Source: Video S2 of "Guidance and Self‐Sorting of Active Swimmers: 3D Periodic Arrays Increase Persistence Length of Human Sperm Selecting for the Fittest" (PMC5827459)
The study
The authors use computer simulations to design flow-free microfluidic channels containing periodic arrays of pillars, load human semen at the inlet, and study how sperm swim through arrays of different spacing and which sperm reach the outlet.

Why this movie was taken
It is one of five experimental movies, one per pillar spacing (18 × 26, 22 × 22, 22 × 26, 26 × 26 and 30 × 26 µm); this one is most likely 22 × 22 µm. Unstained human sperm are filmed in bright field (10× is stated) in a 50 µm high PDMS-on-glass channel. The regularly spaced dark rings are pillars, nominally 10 µm in diameter. Thin white lines are overlaid sperm trajectories, already drawn in the first frame; the paper tracked sperm with the ImageJ CASA plugin. Single panel. Stated rate 10 frames per second; the clock runs from 00:00 to 13:40 s, read as about 13.4 s given 134 frames. Scale bar 50 µm.

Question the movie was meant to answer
How do sperm move among pillars at this spacing, and what shapes and directions do their paths take?

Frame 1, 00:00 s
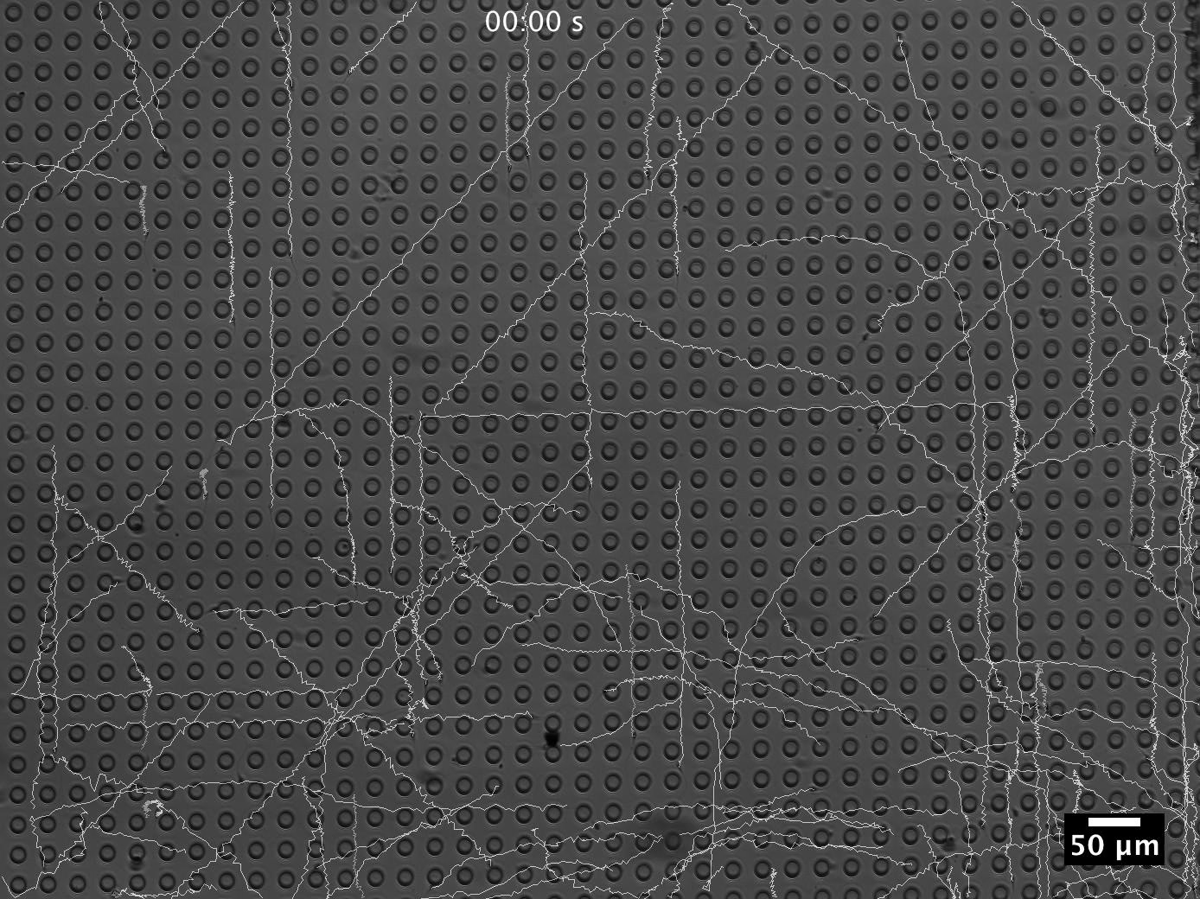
Human sperm are swimming through a flow-free forest of pillars, so each cell's progress comes from its own flagellum. A human sperm has a head about 5 µm long and a tail of roughly 50 µm; dynein motors bend the tail in waves driven by ATP, and the recoil swings the head from side to side. Because the tail is longer than the distance between neighbouring pillars, its beat should meet pillars repeatedly, through contact or through the fluid. In other confined settings, sperm tend to follow surfaces. The experiment asks whether this lattice straightens, redirects or traps them.

The trajectories are already drawn, so this frame records where tracked cells go, but not yet when or in which direction. Small dark heads, some with a faint trailing tail, lie along the lines. Many paths run along rows, columns or 45° diagonals, which suggests that the lattice biases heading, while others arc across several lanes. The longest straight paths span about twenty pillar periods, or roughly 440 µm if the period is the nominal 22 µm (the printed bar would make this about a third longer). If each belongs to one cell, it averaged at least about 33 µm/s, brisk progressive swimming. Fine zigzags may be head yaw or tracking jitter. A few compact tangles probably mark cells that are stuck or barely progressing.

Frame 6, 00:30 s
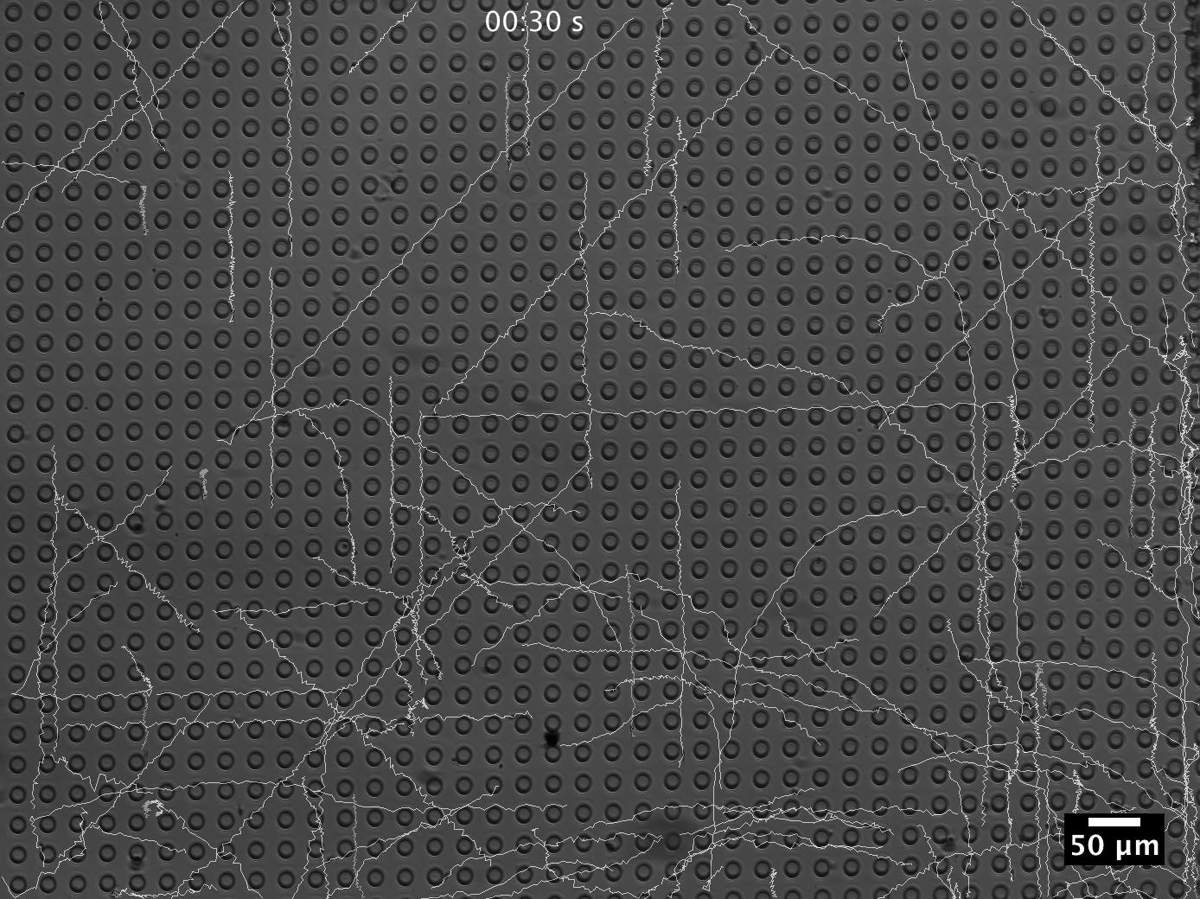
Sperm advance at very different speeds within the same lattice. In this half second one cell swims about 18 µm along a row, close to one 22 µm pillar period, while another creeps only about 7 µm up a column lane. Across the cells that can be followed, speeds run from about 6 to 32 µm/s, with a median near 16 µm/s. The heads move along the paths already drawn, so the lines record real cells.

Most of them also share a direction: about four fifths have a component of motion toward the same end of the channel, and column swimmers almost all head that way. The reason is not shown. Human sperm typically beat their tails at some 10 to 20 Hz, so each motile cell probably completed several beats here, too fast to resolve at this frame rate. Steering by the lattice should show only over several pillar encounters.

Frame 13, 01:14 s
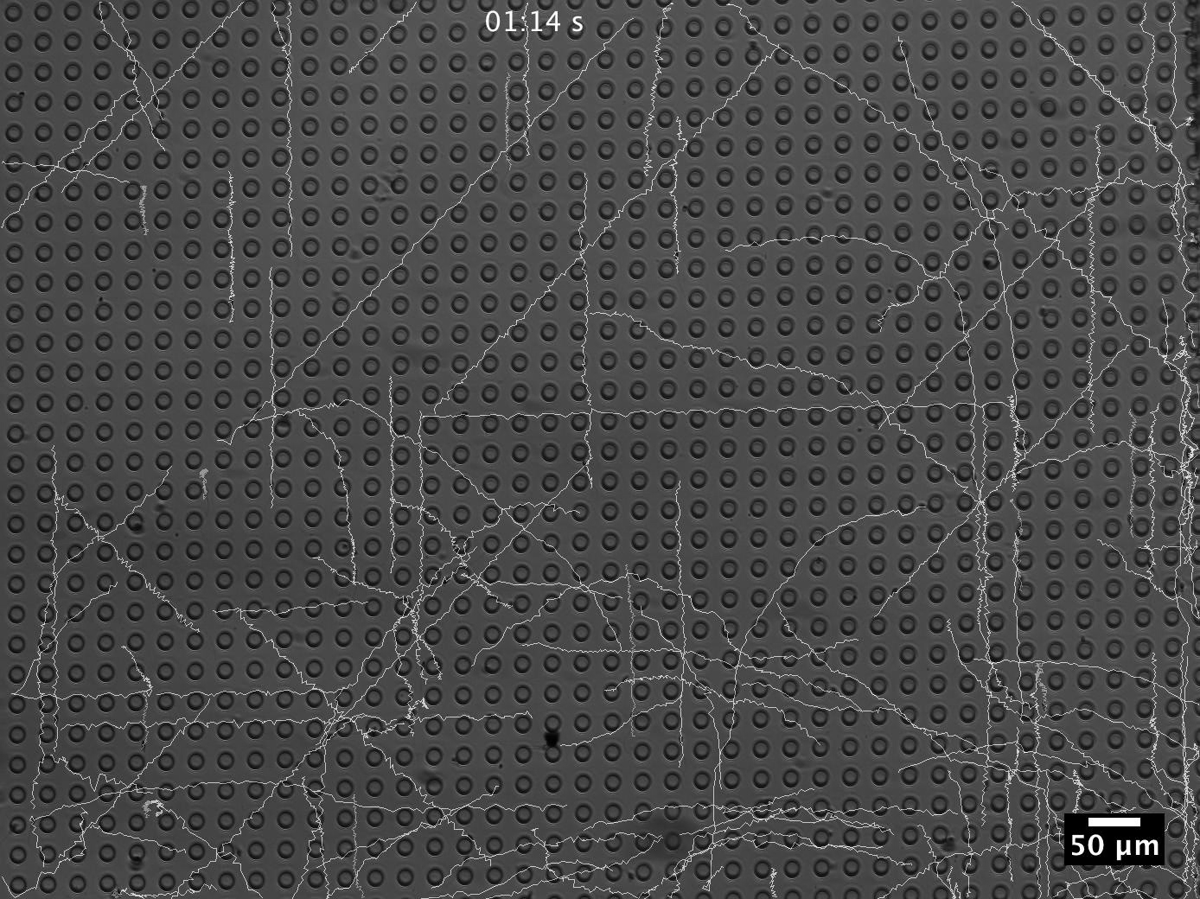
Tightly zigzagged tracks in the columns belong to slow swimmers. Over these 0.7 s, the cell on one short, zigzagged column track advances about 7 µm, roughly 11 µm/s, while the cell on the long, smoother row track advances about 21 µm, roughly 31 µm/s. The two heads scatter sideways by a similar amount, about 1 µm, so the slow cell's track looks tighter because more side-to-side steps are packed into each micrometre of progress.

The slow cell may beat weakly or meet more drag near the pillars; nothing here separates these. At 10 frames per second the flagellar beat is undersampled, so the zigzags cannot give beat frequency or true amplitude, and part of the scatter may be error in locating the head. The slow cell nevertheless holds its column lane without turning, so keeping to a lane does not require fast swimming.

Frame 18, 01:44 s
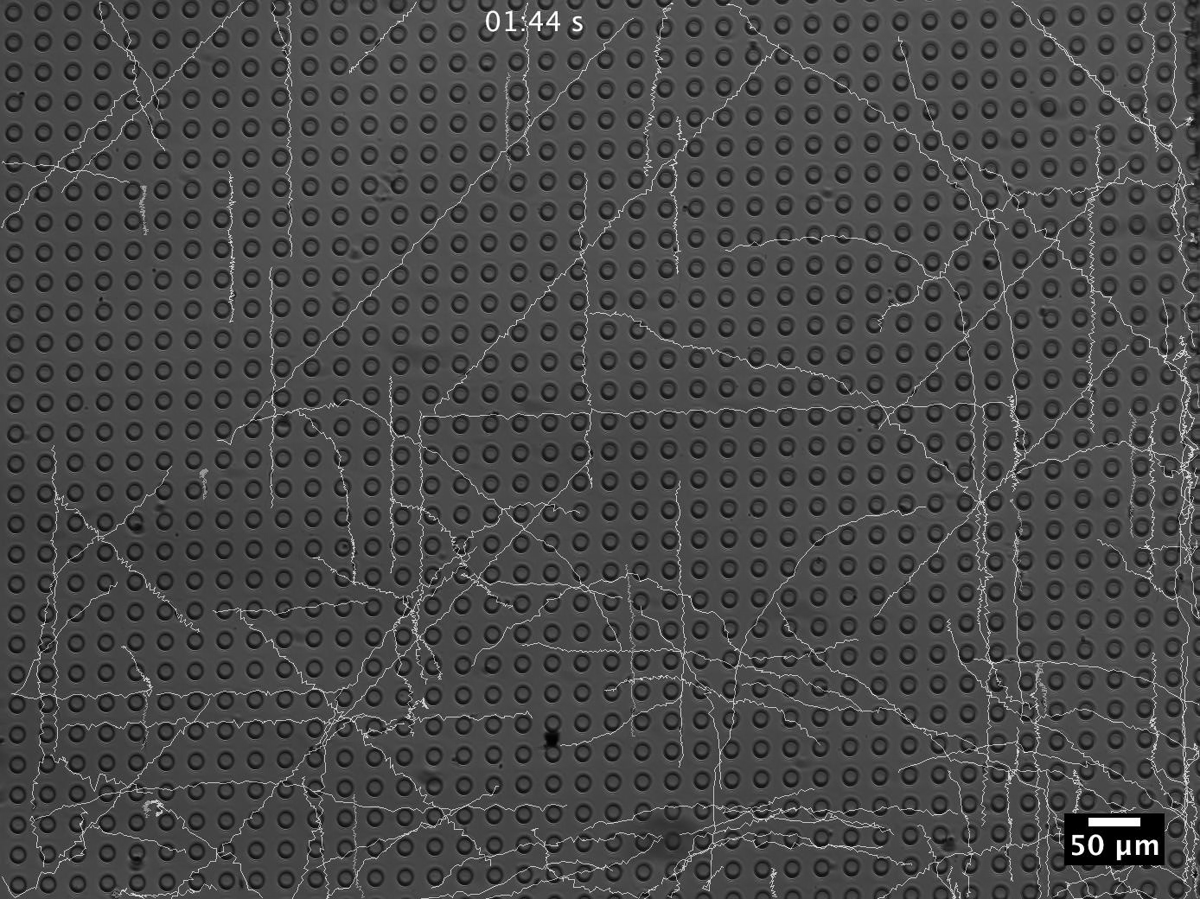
One sperm near the crowded side is curving across the lattice instead of following a lane. In this half second it swims about 14 µm at close to a row heading and turns by about 7° to its left as seen here, onto the start of a broad drawn arc. Its head passes across a pillar's outline, so it is probably swimming at a height where that pillar does not block it, above or below the pillar's end. In other work, an asymmetric, nearly planar tail beat gives curved swimming near surfaces (PMC8249298), so this arc is probably the cell's own turning.

Elsewhere a second cell swims along a column lane whose drawn line later bends out into another arc. Because it is moving toward that bend, this join should be an exit from a lane and not a capture into one. Straight lane swimming and curving therefore occur side by side in different cells.

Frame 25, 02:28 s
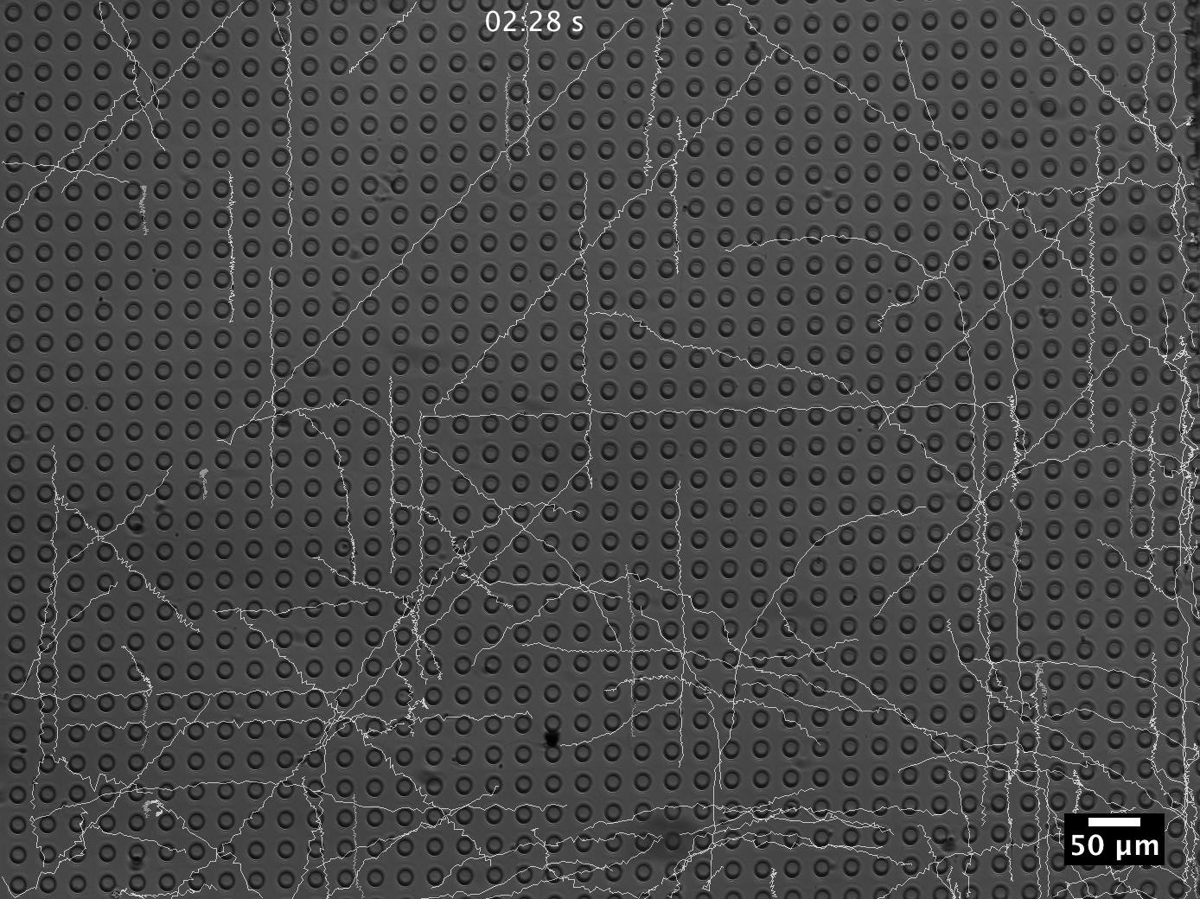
A sperm that had been swimming along the side of the channel turns away into the lattice. It moves about 17 µm in these 0.7 s, and its heading swings by about 35°, from along the wall toward a 45° diagonal, as it rounds a pillar in the lane beside the boundary. A dark strip cutting through the last pillar column marks a side wall there. This explains the crowding: in other work, sperm accumulate along walls and especially corners (bull sperm, PMC4876399). The turn shows that a wall-following cell can be redirected by pillars next to the wall.

The wall runs parallel to the columns, so columns lie along the channel and rows across it. The two directions are therefore not equivalent for cells arriving from the inlet, even though the lattice is nearly square. That difference, and the slow speed of many column swimmers, can explain why tight zigzags gather on columns without invoking sideways tracking jitter.

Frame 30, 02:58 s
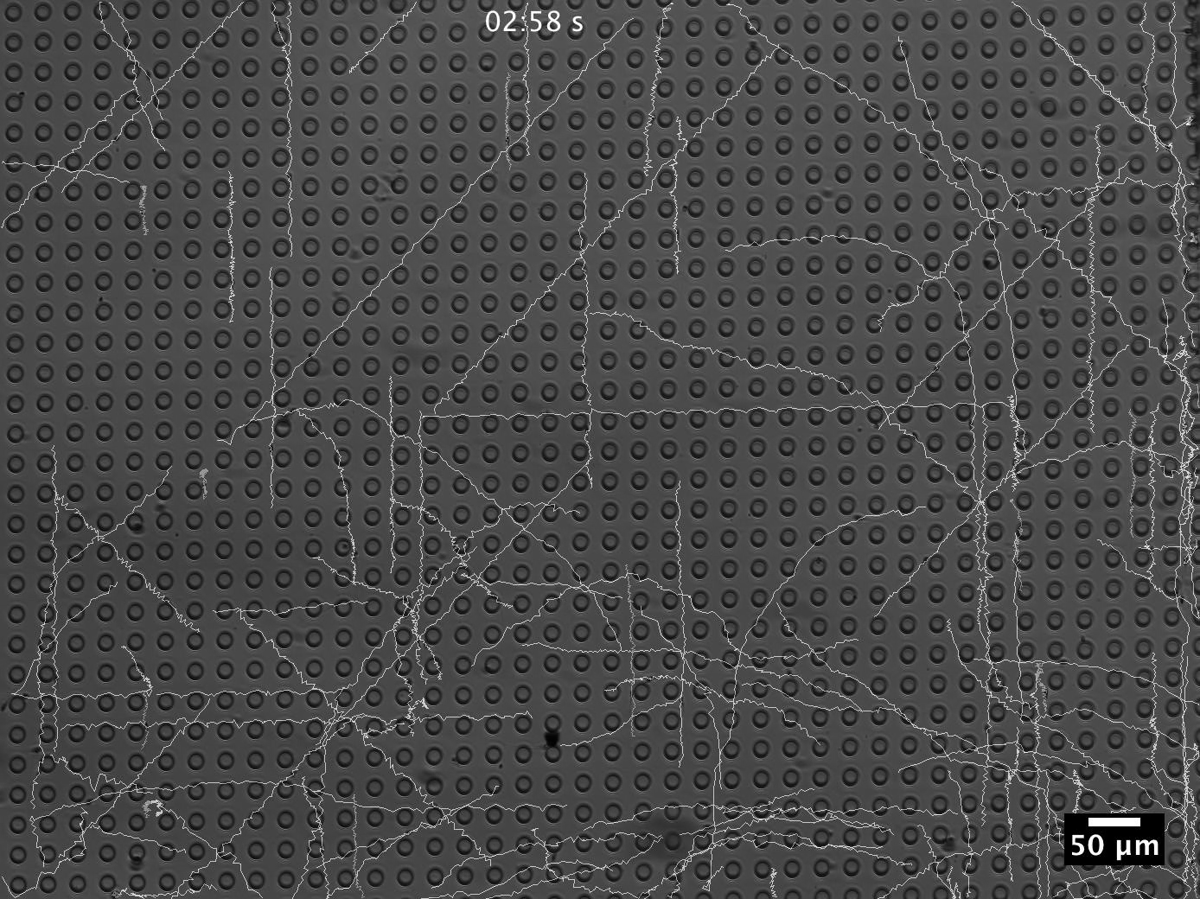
Two sperm are using the same column lane at different speeds, which explains an apparent change from smooth arc to tight zigzag. In this half second the cell nearer the drawn arc advances about 11 µm, roughly 23 µm/s, toward the bend. Well behind it, another cell advances only about 6 µm, roughly 12 µm/s, and its head traces the zigzagged stretch. Both head toward the same end of the channel.

The joined line therefore need not mean that one sperm changed its head movement on entering the lane. The smooth and zigzagged stretches belong to a faster and a slower cell, so a split between fast and slow swimmers remains the simplest reading. Pillar drag could still contribute to the slower cell's speed, but the faster cell passes the same kind of gaps, so the lane alone does not slow every sperm.

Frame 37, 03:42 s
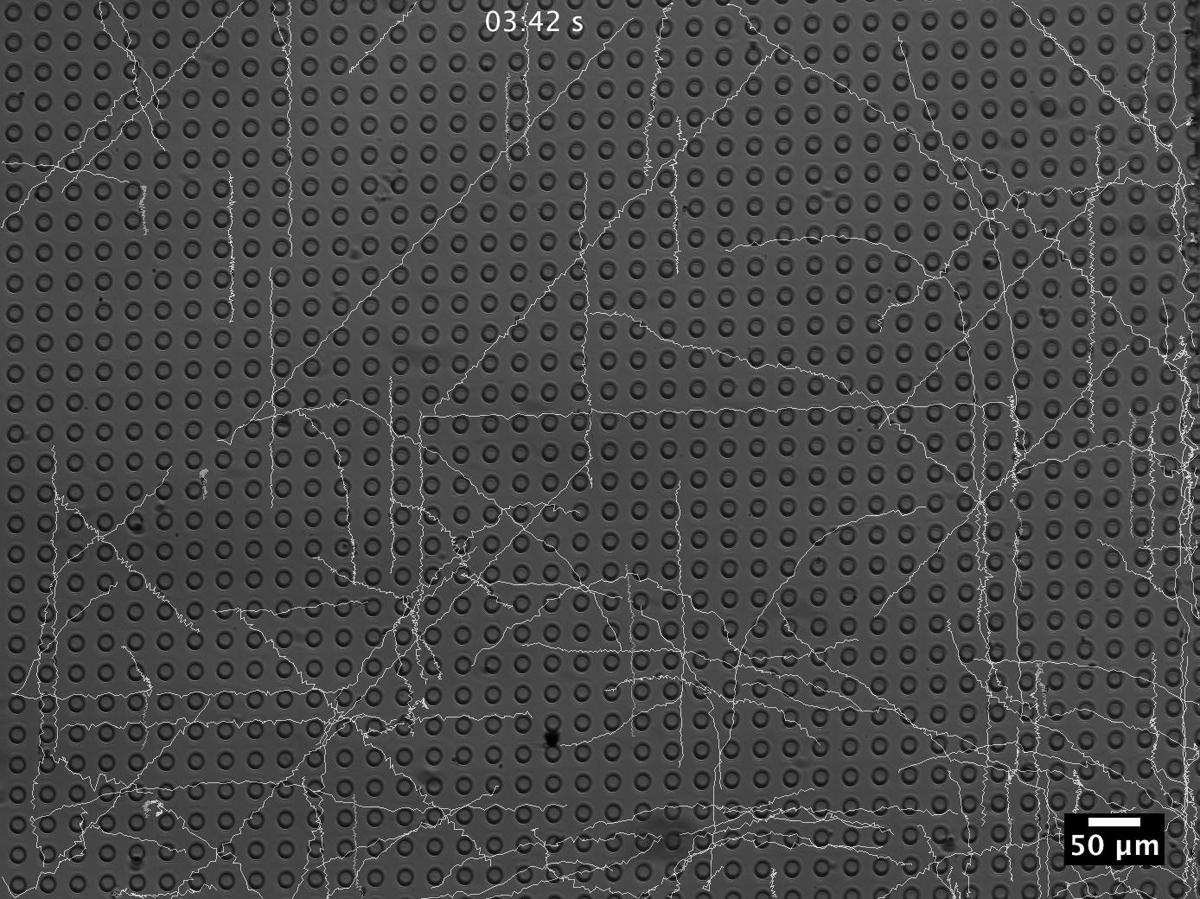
Sperm keep close to the pillars as they move through the lanes. During these 0.7 s about 42% of head positions in the open lattice lie 6 to 9 µm from a pillar centre, although that ring occupies only about 29% of the area. With pillars about 5 µm in radius, this puts the head's midline within a few micrometres of the pillar face. Fast row and diagonal swimmers advance about 22 to 24 µm meanwhile, roughly one pillar period. Their lanes probably guide them by repeated contact or near-contact with pillar sides.

A 22 µm period and nominal 10 µm pillars leave row and column lanes about 12 µm wide, but a 45° diagonal only about 5.6 µm. A head about 3 µm wide fits both, while head swing and tail beat have less room on the diagonal. One cell in the open lattice also turns from a column heading toward a diagonal near the end of the interval, so the same gap permits several headings.

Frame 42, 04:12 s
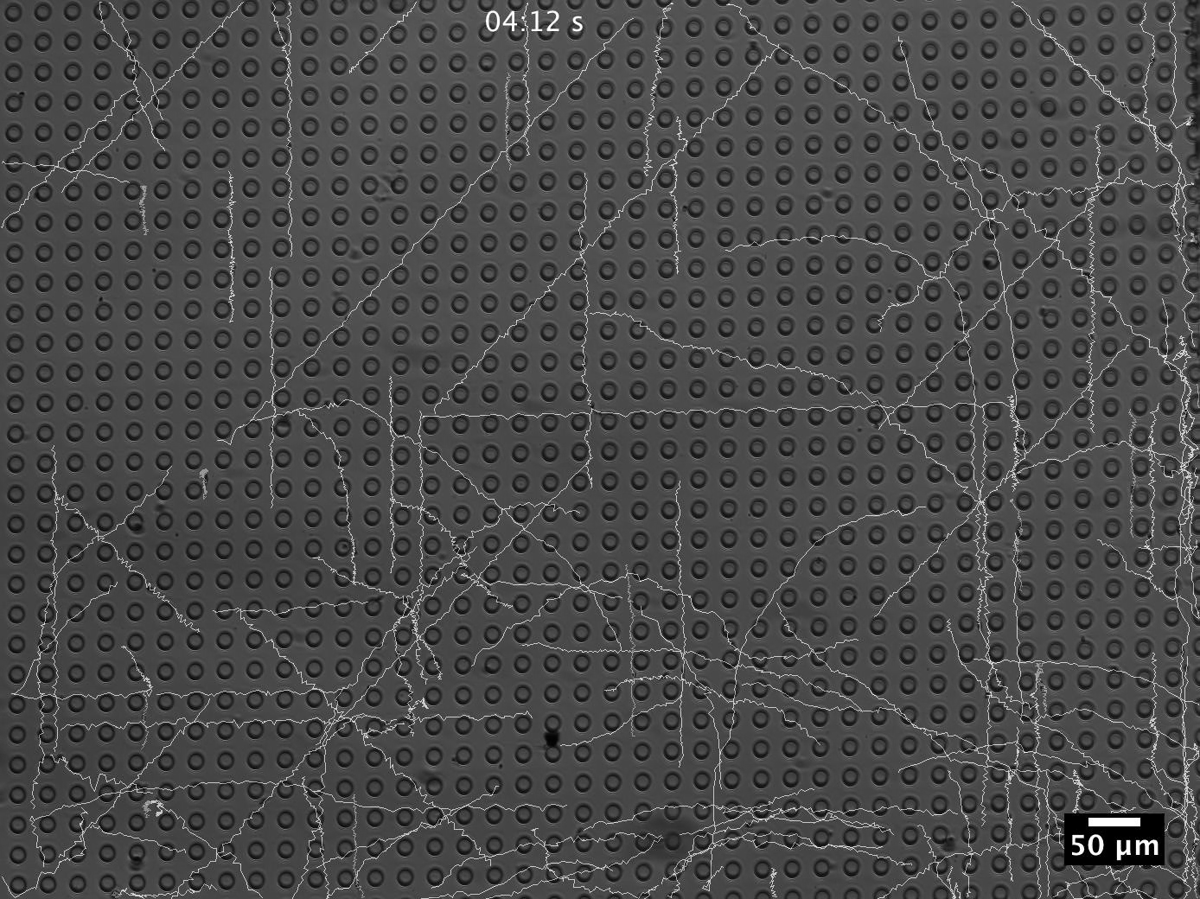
A row swimmer and a column swimmer meet in one gap and both keep their lanes. Their heads come within about 3 µm of each other in projection partway through this half second; the row cell then continues along its row and the slower column cell along its column, with no lasting change of heading in either. The row cell advances about 16 µm in the interval. Contact with another sperm therefore need not break lane guidance, though the two may have differed in height.

The row cell's head rides along the pillars bordering one side of its lane, rising past each pillar and dipping between them. This scalloped path is what repeated deflection by pillar faces would produce, and it is hard to explain as straight swimming in a cell that merely entered well aligned. Nearby, the curving sperm passes its head across the outline of a pillar, so it is not being turned aside in the same way.

